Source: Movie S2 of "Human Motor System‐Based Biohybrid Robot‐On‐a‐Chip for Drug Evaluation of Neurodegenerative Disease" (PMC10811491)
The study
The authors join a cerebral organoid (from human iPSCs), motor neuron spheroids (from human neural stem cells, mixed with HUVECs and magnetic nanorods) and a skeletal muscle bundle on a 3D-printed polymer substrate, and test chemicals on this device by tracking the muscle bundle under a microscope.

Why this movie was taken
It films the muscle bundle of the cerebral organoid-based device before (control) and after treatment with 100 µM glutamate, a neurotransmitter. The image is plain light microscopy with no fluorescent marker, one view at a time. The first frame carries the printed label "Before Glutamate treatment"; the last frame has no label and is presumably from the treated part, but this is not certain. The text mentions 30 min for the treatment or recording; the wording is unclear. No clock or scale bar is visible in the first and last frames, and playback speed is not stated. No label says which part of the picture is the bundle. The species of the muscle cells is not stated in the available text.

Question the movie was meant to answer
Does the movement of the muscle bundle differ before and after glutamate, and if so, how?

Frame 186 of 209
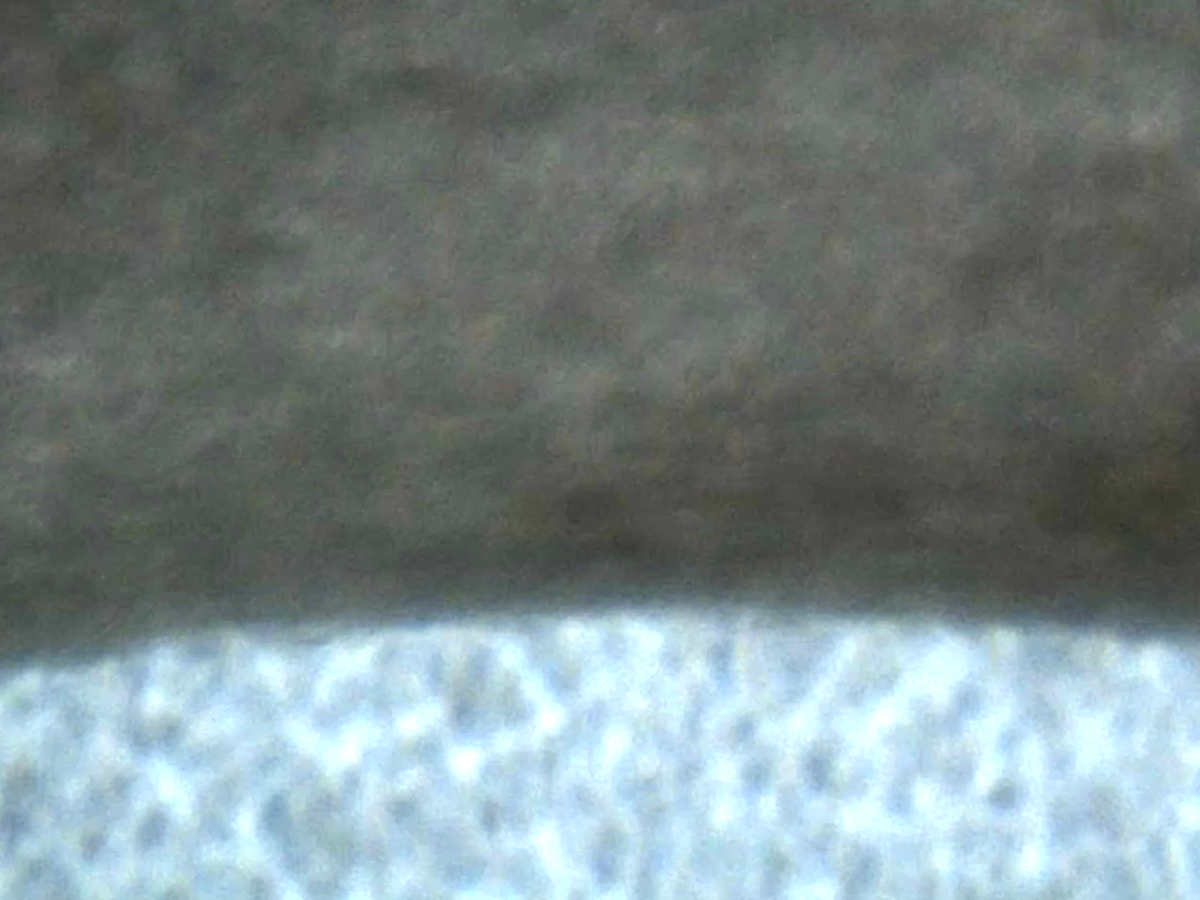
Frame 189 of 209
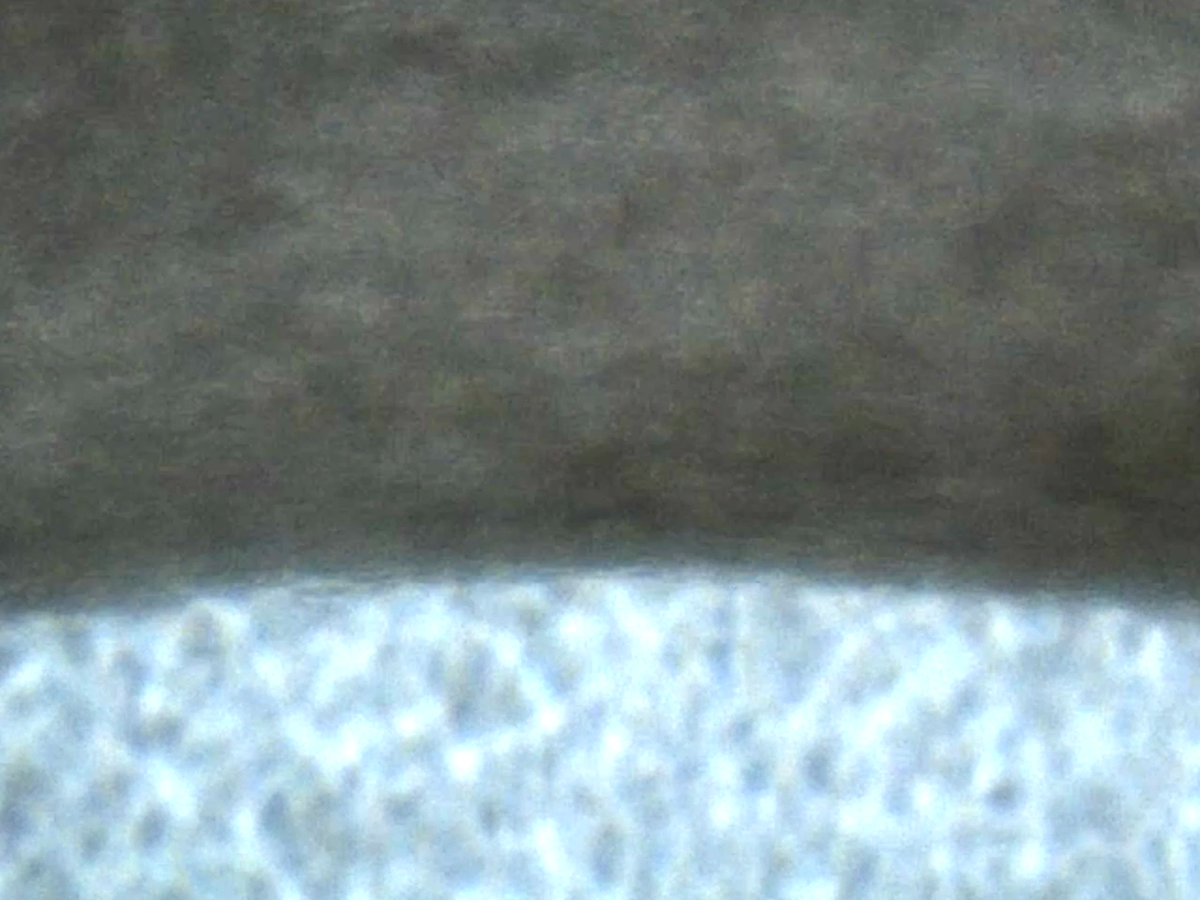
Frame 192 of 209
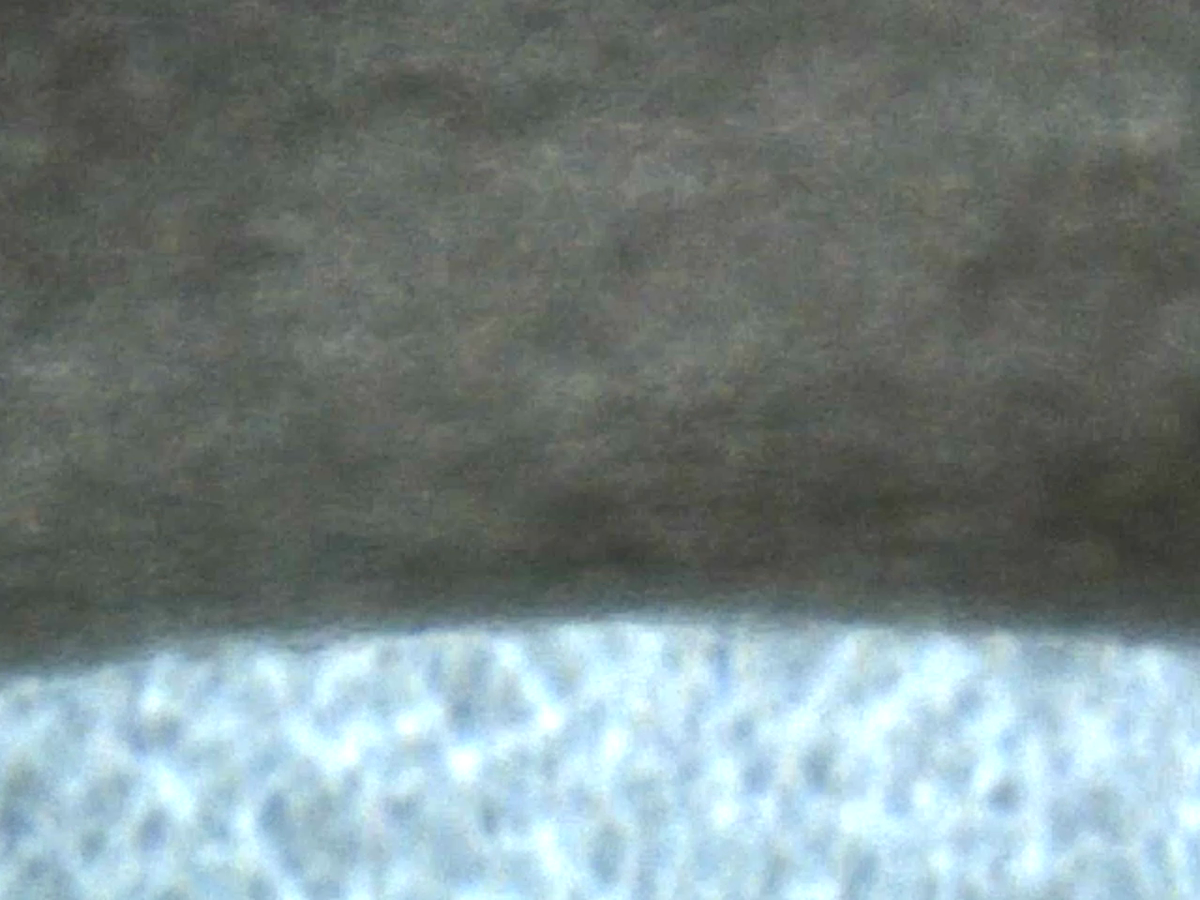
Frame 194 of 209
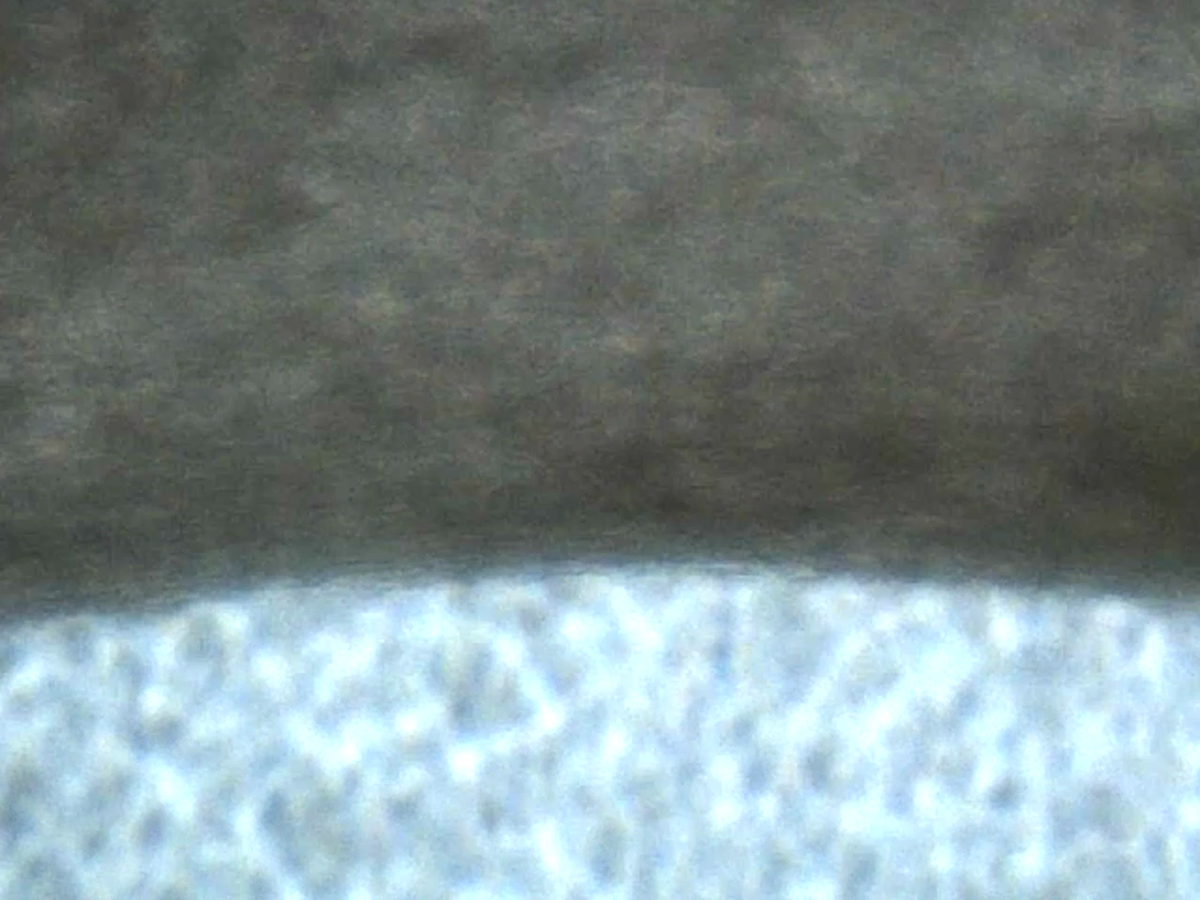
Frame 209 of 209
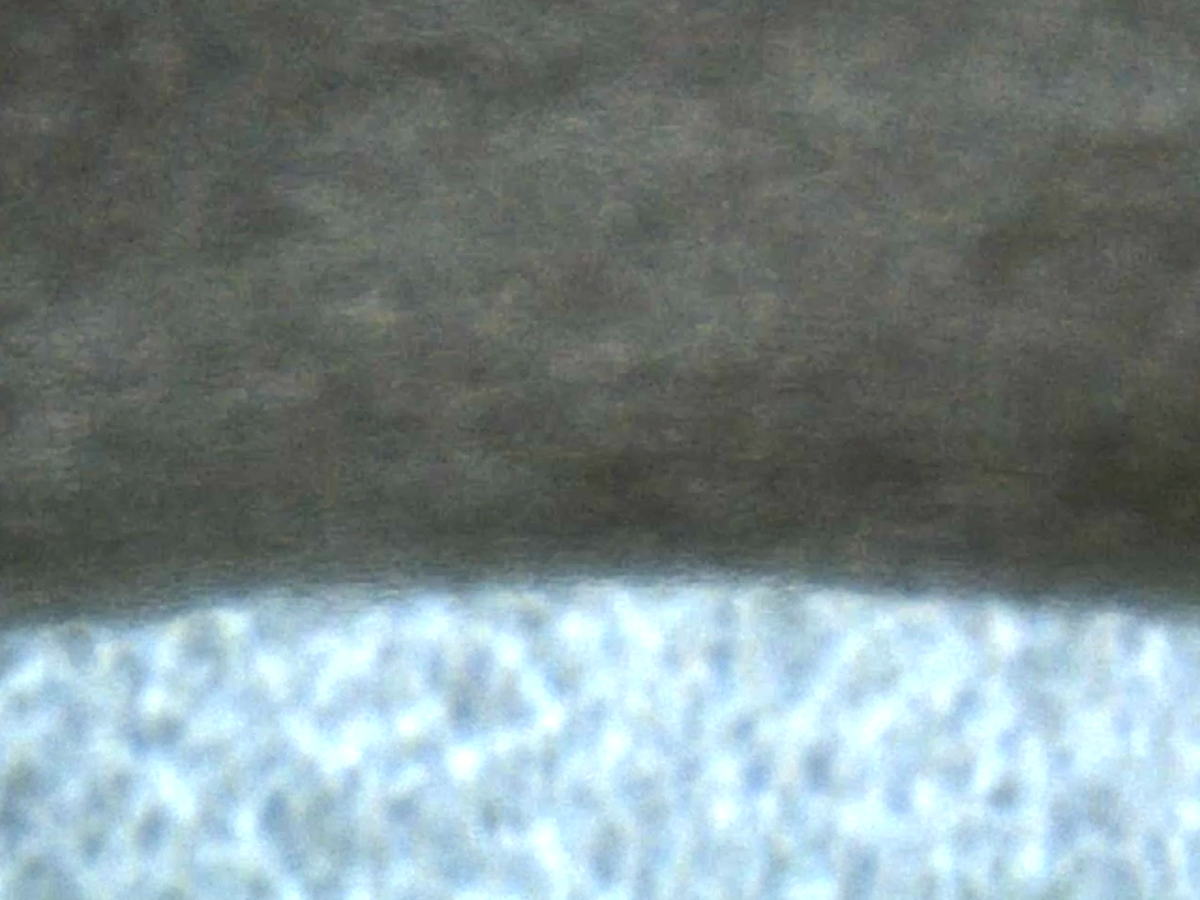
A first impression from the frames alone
Full-size lengthwise slide while the border hardly moves sideways. Seen: between 188 and 191 the internal patches slide along the fibres and back by about a full stroke's length, while the border stays near its inward position; one end also tilts slightly. Inference: the bundle has at least two partly independent movements, so a single contraction along one fixed path does not explain it. Myotube groups toward the two ends could pull at different times, like a tug of war, without the whole bundle contracting together. Alternative: axial elastic ringing after a stroke, or external vibration.

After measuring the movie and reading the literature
Muscle strip once slid lengthwise, edge nearly still
In 1 of 65 separate images after glutamate, a lab-grown mouse muscle strip had slid along its length about as far as in a normal beat while its edge stayed near the resting position; the cause was not tested.

The cause of this movement was not tested and cannot be from these files: there is no calcium signal, no view of the bundle's ends, no passive control and too few images per beat. What can be judged is the movement.

After glutamate the filmed waist of the bundle jumps outward and to the left together, then returns to an inward resting place; 18 of 65 distinct images catch it well outward. The first reader's exception is real. In frame 189 the texture lies 16-22 px along the fibres from frames 188 and 191, as far as the lengthwise part of a normal stroke, while the border stays inward, moving 4-17 px against 35-59 px in the next stroke, and tilts by 0.6 degrees. Two tracking methods agree, the background is still to 0.4 px, and no pair of neighbouring images reproduces it (25% at best, against 84-88% for images that are blends).

But it is 1 of 65 images, since frame 190 copies 189. It is also the extreme of a spread: 7 of 65 images lie clearly off the straight stroke line, three on this side and four on the other, where the waist moves outward without the leftward slide. At least one of those four, 113, could be a blend. If the usual path is allowed to curve, frame 189 is about 3 SD off instead of 6 MAD. So movement along one line is excluded in this recording; a repeating loop is not.

Unequal pulling by parts of the bundle outside the view is my best guess, at about 50%. The paper's pictures show a four-legged bundle around two pillars, and at 189 the visible stretch is carried with 0.3% strain. Rebound is less likely: none of 18 images right after a stroke shows the slide alone, and the image before 189 is at rest. Coarse sampling keeps it open. A tug of war between two ends is not shown.

The slide is absent from the untreated part, and from the levodopa movie in 70 distinct images that share one path. That is another bundle with smaller strokes, so a link with glutamate cannot be claimed.

The paper plots one unsigned displacement; its drawings only show arrows along the bundle. The nearest paper opened, on spinal cord driving the same muscle cells under glutamate, follows one pillar. What is left as new is small: in one bundle, one displacement trace merges movements that can occur apart.

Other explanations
1. Elastic rebound or ringing (about 20%). For: inward overshoots lie beside strong strokes (127, 130, 182, 185, 191, 194). Against: 0 of 18 images directly after a stroke are lengthwise-only; their median is back near rest (-0.6, 3.2), and 189 is preceded by 188, at rest. Sampling is too coarse to exclude it.
2. One repeating loop with different outward and return limbs, caught at a rare phase (about 18%). For: a stroke spans about one image; 124 lies between rest and a stroke, as an outward limb would. Against: off-line bias drifts from +4.2 to -3.8 px between first and last third, and 189 lies further inward than rest. Not excluded.
3. Sway of medium or chip (about 9%). For: a free waist could sway over a still substrate; nothing in the movie tests this. Against: background still at this event, none in the untreated part, which is however a separate take.
4. Tracking, blending or focus artefact (about 3%). Two methods agree; best blend 25%. Row-by-row readout could add shear, not a 16-22 px shift.

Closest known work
Nearest opened: PMC7190368 (passages). Rat spinal cord drives C2C12 muscle; glutamate makes contractions more regular. Same muscle and stimulus; measured at one pillar. Left as new: only the two-dimensional, separable movement of the waist in one bundle. 
PMC10811491 (source, opened): same recording, reduced to one number. 
PMC12499486 (passages): related robot-on-a-chip; pillar edge distance. 
PMC7064368 (passages): neuron-muscle strips on pillars; no separate movements found. 
PMC10640616 (passages): C2C12 myotubes tracked in subregions, then averaged as distance from rest. 
PMC7582362 (not opened, listing): regional motion onset in human muscle by ultrasound.
That cultured myotubes need not twitch together is established knowledge; I did not find a paper stating it for such a bundle.

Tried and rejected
- Stage or camera shift: background fixed at the event.
- Blend of neighbours: best pair explains 25%, while the test recognises 133 and 147.
- Rebound straight after a stroke: 0 of 18.
- My earlier statement that one fixed path is ruled out: narrowed to one straight line, since a curved path or loop fits better.
- Same event in the levodopa movie: 0 of 70.
- Frame rate from matching Fig. 6b by eye: inconclusive, so no seconds or micrometres are given.
- First tracking run gave no output; repeated at half resolution.
- Seven searches gave no report of separable lengthwise and crosswise movement; a limited search.

